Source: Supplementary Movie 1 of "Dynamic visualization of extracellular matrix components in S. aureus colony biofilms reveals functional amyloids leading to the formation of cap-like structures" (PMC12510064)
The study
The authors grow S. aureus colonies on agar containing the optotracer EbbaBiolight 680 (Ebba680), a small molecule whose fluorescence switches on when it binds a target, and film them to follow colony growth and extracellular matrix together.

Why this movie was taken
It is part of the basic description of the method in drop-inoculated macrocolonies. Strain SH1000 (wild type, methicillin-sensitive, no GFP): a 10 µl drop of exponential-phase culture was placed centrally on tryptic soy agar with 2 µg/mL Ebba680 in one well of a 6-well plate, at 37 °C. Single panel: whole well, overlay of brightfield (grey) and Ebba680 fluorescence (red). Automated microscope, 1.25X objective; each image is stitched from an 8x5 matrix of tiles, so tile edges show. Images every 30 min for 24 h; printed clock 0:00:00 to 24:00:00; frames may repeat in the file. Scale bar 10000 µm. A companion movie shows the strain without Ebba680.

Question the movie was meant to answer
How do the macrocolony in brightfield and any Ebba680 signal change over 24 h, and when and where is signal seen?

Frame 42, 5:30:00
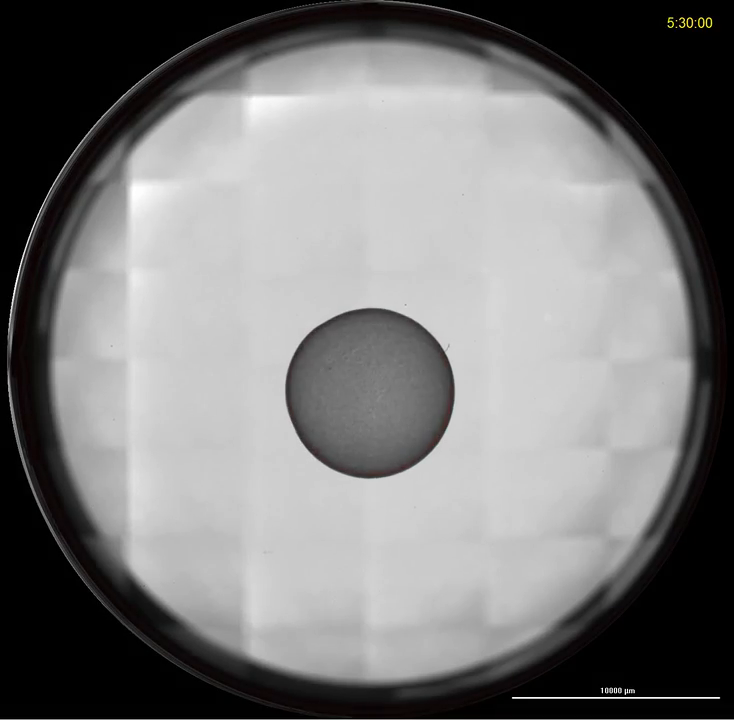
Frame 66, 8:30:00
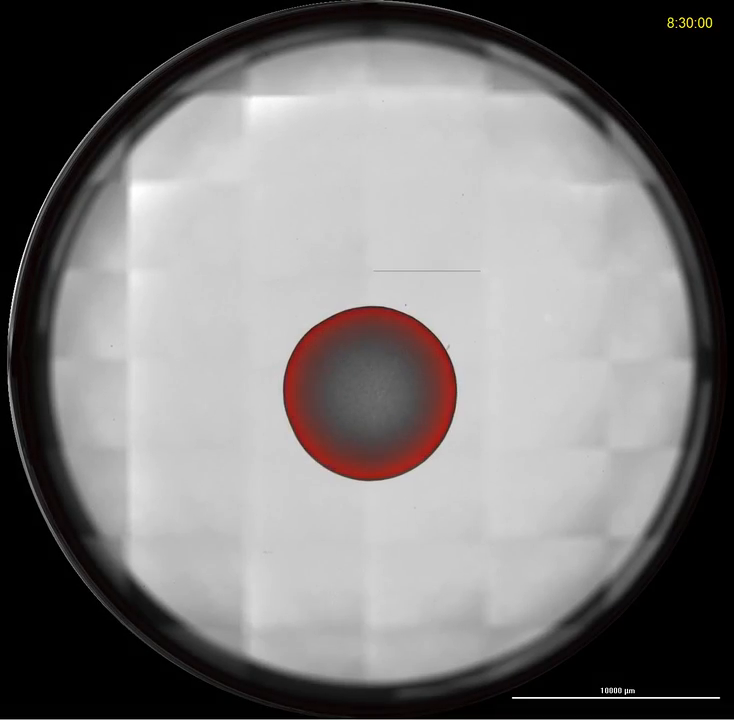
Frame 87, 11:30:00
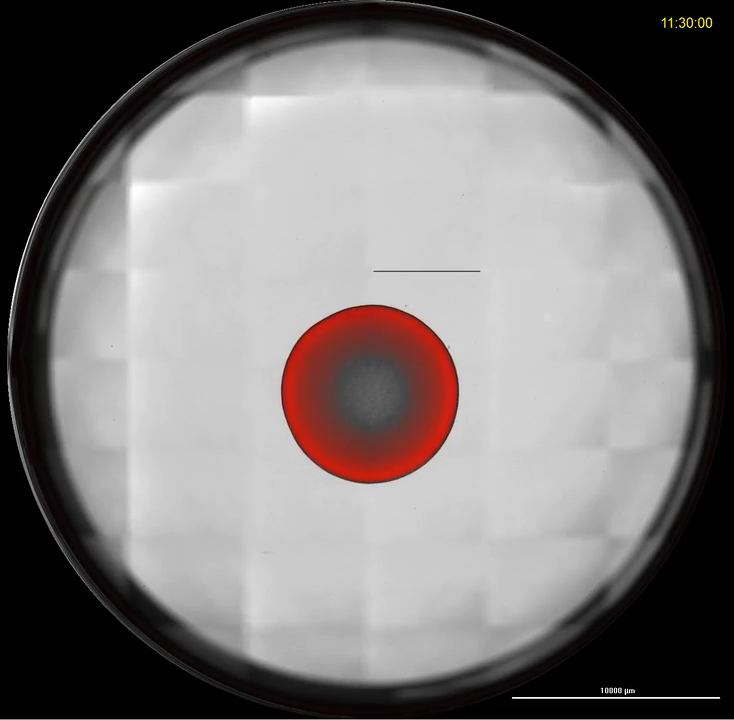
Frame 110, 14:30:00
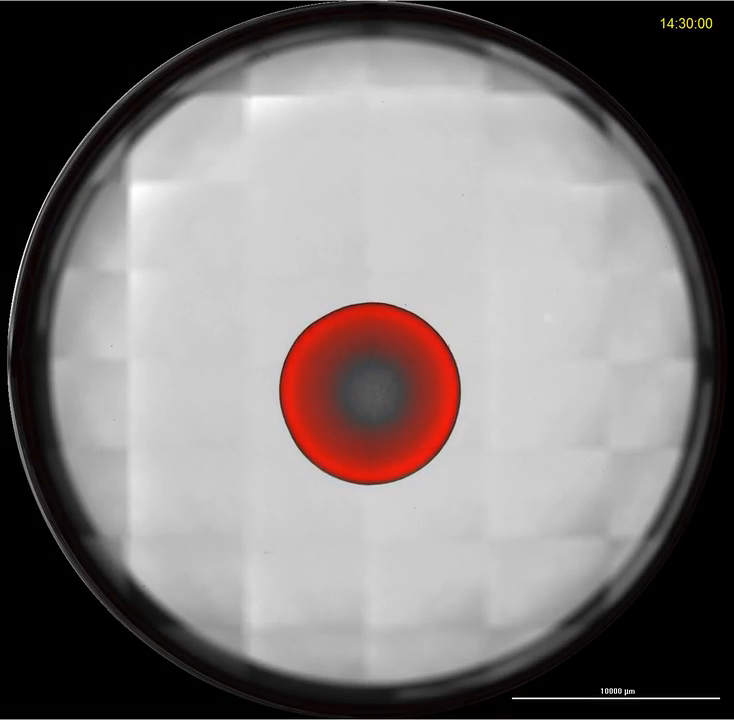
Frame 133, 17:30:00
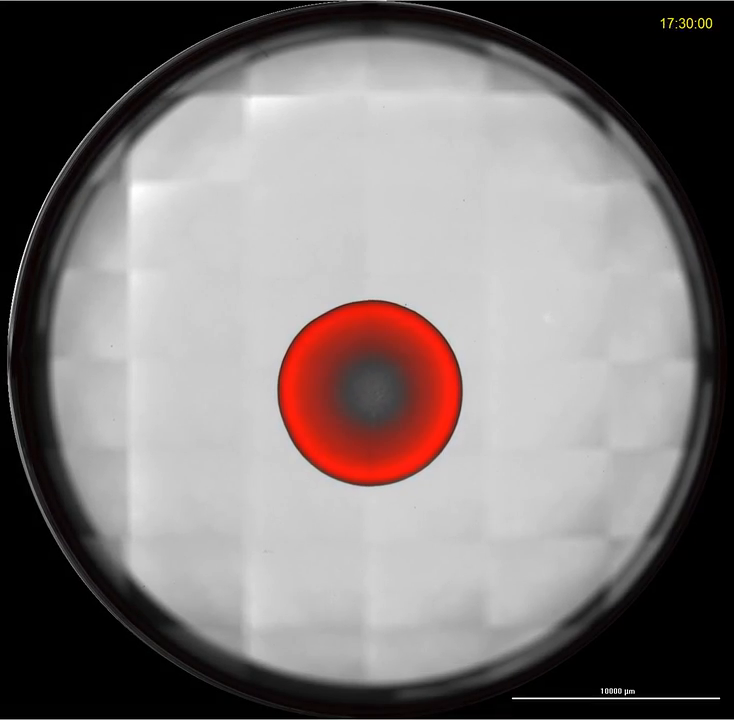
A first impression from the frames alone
The decelerating inward front may be a fixed radial profile rising through a visibility threshold, not a travelling wave. The lit zone reaches nearly 2 mm inward within 3 h of onset (5:30 to 8:30). The signal-free core then shrinks only from about 3.4 mm across (11:30) to 3.0 (14:30), 2.6 (17:30) and 2 mm (24:00). Using these note values, depth from the original footprint rises more slowly than the square root of time since onset and is closer to its logarithm. A logarithmic front is what a fixed threshold would reveal if signal falls roughly exponentially with distance from the edge while its amplitude climbs everywhere. The border stays a graded fade, and the outer zone keeps brightening while the front slows, as that predicts. If so, nothing has to spread inward: all cells could gain target or tracer together, scaled by a radial gradient set early by biomass, nutrients or tracer supply. The fit uses few points and a front that depends on the overlay, so this is inference.

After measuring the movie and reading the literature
Inward-spreading matrix signal is largely a display effect
The red matrix stain seems to creep from the rim of a Staphylococcus colony towards its centre, but the merged picture appears to hide red wherever it is dimmer than the grey image, and the visible part of the stain brightens by a similar factor at each distance from the centre.

Two tests are missing: raw fluorescence was not available, so the hidden core could not be measured, and the paper does not state its overlay rule. What follows rests on one SH1000 dish and one agr-mutant dish.

The red stain appears first at the rim and its inner edge moves inward ever more slowly: 3.8 mm from the centre at 5.5 h, 2.2 at 8.5, 1.6 at 11.5, 0.93 at 23.5 h. A logarithm fits better than a square root at all six thresholds, but a saturating curve fits better still.

The edge is mostly a display contour. After correcting an apparent colour-matrix mismatch, red equals brightfield grey in the core, dips at the border and then climbs. Fine red texture follows grey in 10 of 10 core measurements and opposes it in 10 of 10 ring measurements; in the mutant the ring is negative in 3 of 4. An overlay that shows the brighter of two channels does this, hiding red dimmer than grey. In Fig. 1D the Ebba680-only panel glows across the disc at 6 h while its overlay shows a thin rim. The text reports red throughout by confocal at 6 h, yet says signal 'seemed to spread towards the centre'.

Read as signal, visible red fits one radial profile times a rising amplitude (error 2.15 levels, spread 41); shifting one time curve inward errs by about 10. From 12 to 24 h, gain is 1.33-1.46 at 10 of 10 radii.

Several results limit this. Half-rise is 16-17 h at 8 of 10 radii but 17.5-18 h at the two innermost, a lag that grows inward. Profile ratios drift by up to 12%. A shift-plus-scale model, with more parameters, fits at 1.31. By eye the 6 h profile in Fig. 1D is flatter than at 12 h. In the mutant the two models differ little (0.96 vs 1.55). A small real inward delay is therefore possible.

The first reader's central idea, a roughly fixed profile rising through a visibility threshold, is partly supported. The threshold is not fixed: it is the local grey, which falls as the colony darkens. Red brightening and grey darkening each alone move the modelled border from 2.12 to 1.54 mm; together they reach 0.87. Nor is the profile one exponential.

Seen: border motion, core equality, similar gains. Inferred: the overlay rule. Untested: the core's time course and the cause of the gradient. The nearest paper is the source itself; what is added is the radial analysis and a caution against timing matrix onset from overlays.

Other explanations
1. A travelling production front or diffusing signal is the main cause (about 8%). Against: pure shift fits badly in SH1000 (9.98 vs 2.15) and signal is already disc-wide at 6 h in Fig. 1D and, in the text, by confocal. For: the 1.5-2 h lag towards the inner radii and the flatter 6 h profile; shift plus scale fits at 1.31, with fitted shifts about 5-6.7 h over most of the ring but up to 8.8 h at the innermost. A small inward delay on top of the shared rise is not excluded.
2. Additive overlay with a background cut-off (about 7%). My first model; needed an offset of about 200 levels and conflicts with the ring texture signs and the Ebba-only panels. The one positive ring slope (+0.13, SH1001) and a red excess of 16 just outside the colony edge (may be chroma bleed) do not settle it.
3. Red follows local biomass (about 20% as a cause of the radial gradient; compatible with the main explanation). The border lies at brightfield density 0.45-0.53, but the overlay rule would force nearly that; one density curve fits less well (6.81 vs 2.15 in SH1000; 5.12 vs 0.96 in SH1001).
4. Nutrients or tracer supply set the gradient: untested.

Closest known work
Nearest: PMC12510064, the source (opened): same movie; Fig. 1D and the confocal text already show disc-wide signal at 6 h. Left as new: only the radial analysis and the link from overlay rule to apparent spread. PMC11305213 (opened, passages): E. coli on Ebba680, four regional time curves from the separate fluorescence channel; real structures that extend in and out; other species and target. PMC8605384 (opened, passages): Salmonella curli, matrix forms on site after growth; no inward front in the passages read. PMC12106844 (not opened, abstract opening only): nutrient gradients and colony height in E. coli, a lead. Two searches on overlay pitfalls and apparent waves found nothing relevant.

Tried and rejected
Alpha-blend and additive models of red excess, dropped after colour correction, texture signs and Fig. 1D. Log law as best description: a saturating exponential wins at all six thresholds. Biomass threshold as the cause of the border: nearly forced by the overlay rule. Outside-edge halo at 24 h: inconclusive. Repeated frames removed; the 20 h and 21.5 h image jumps handled by re-centring. Not run: per-radius gains in SH1001; pixel measurement of the published Ebba-only panels (not available in the sandbox, judged by eye).

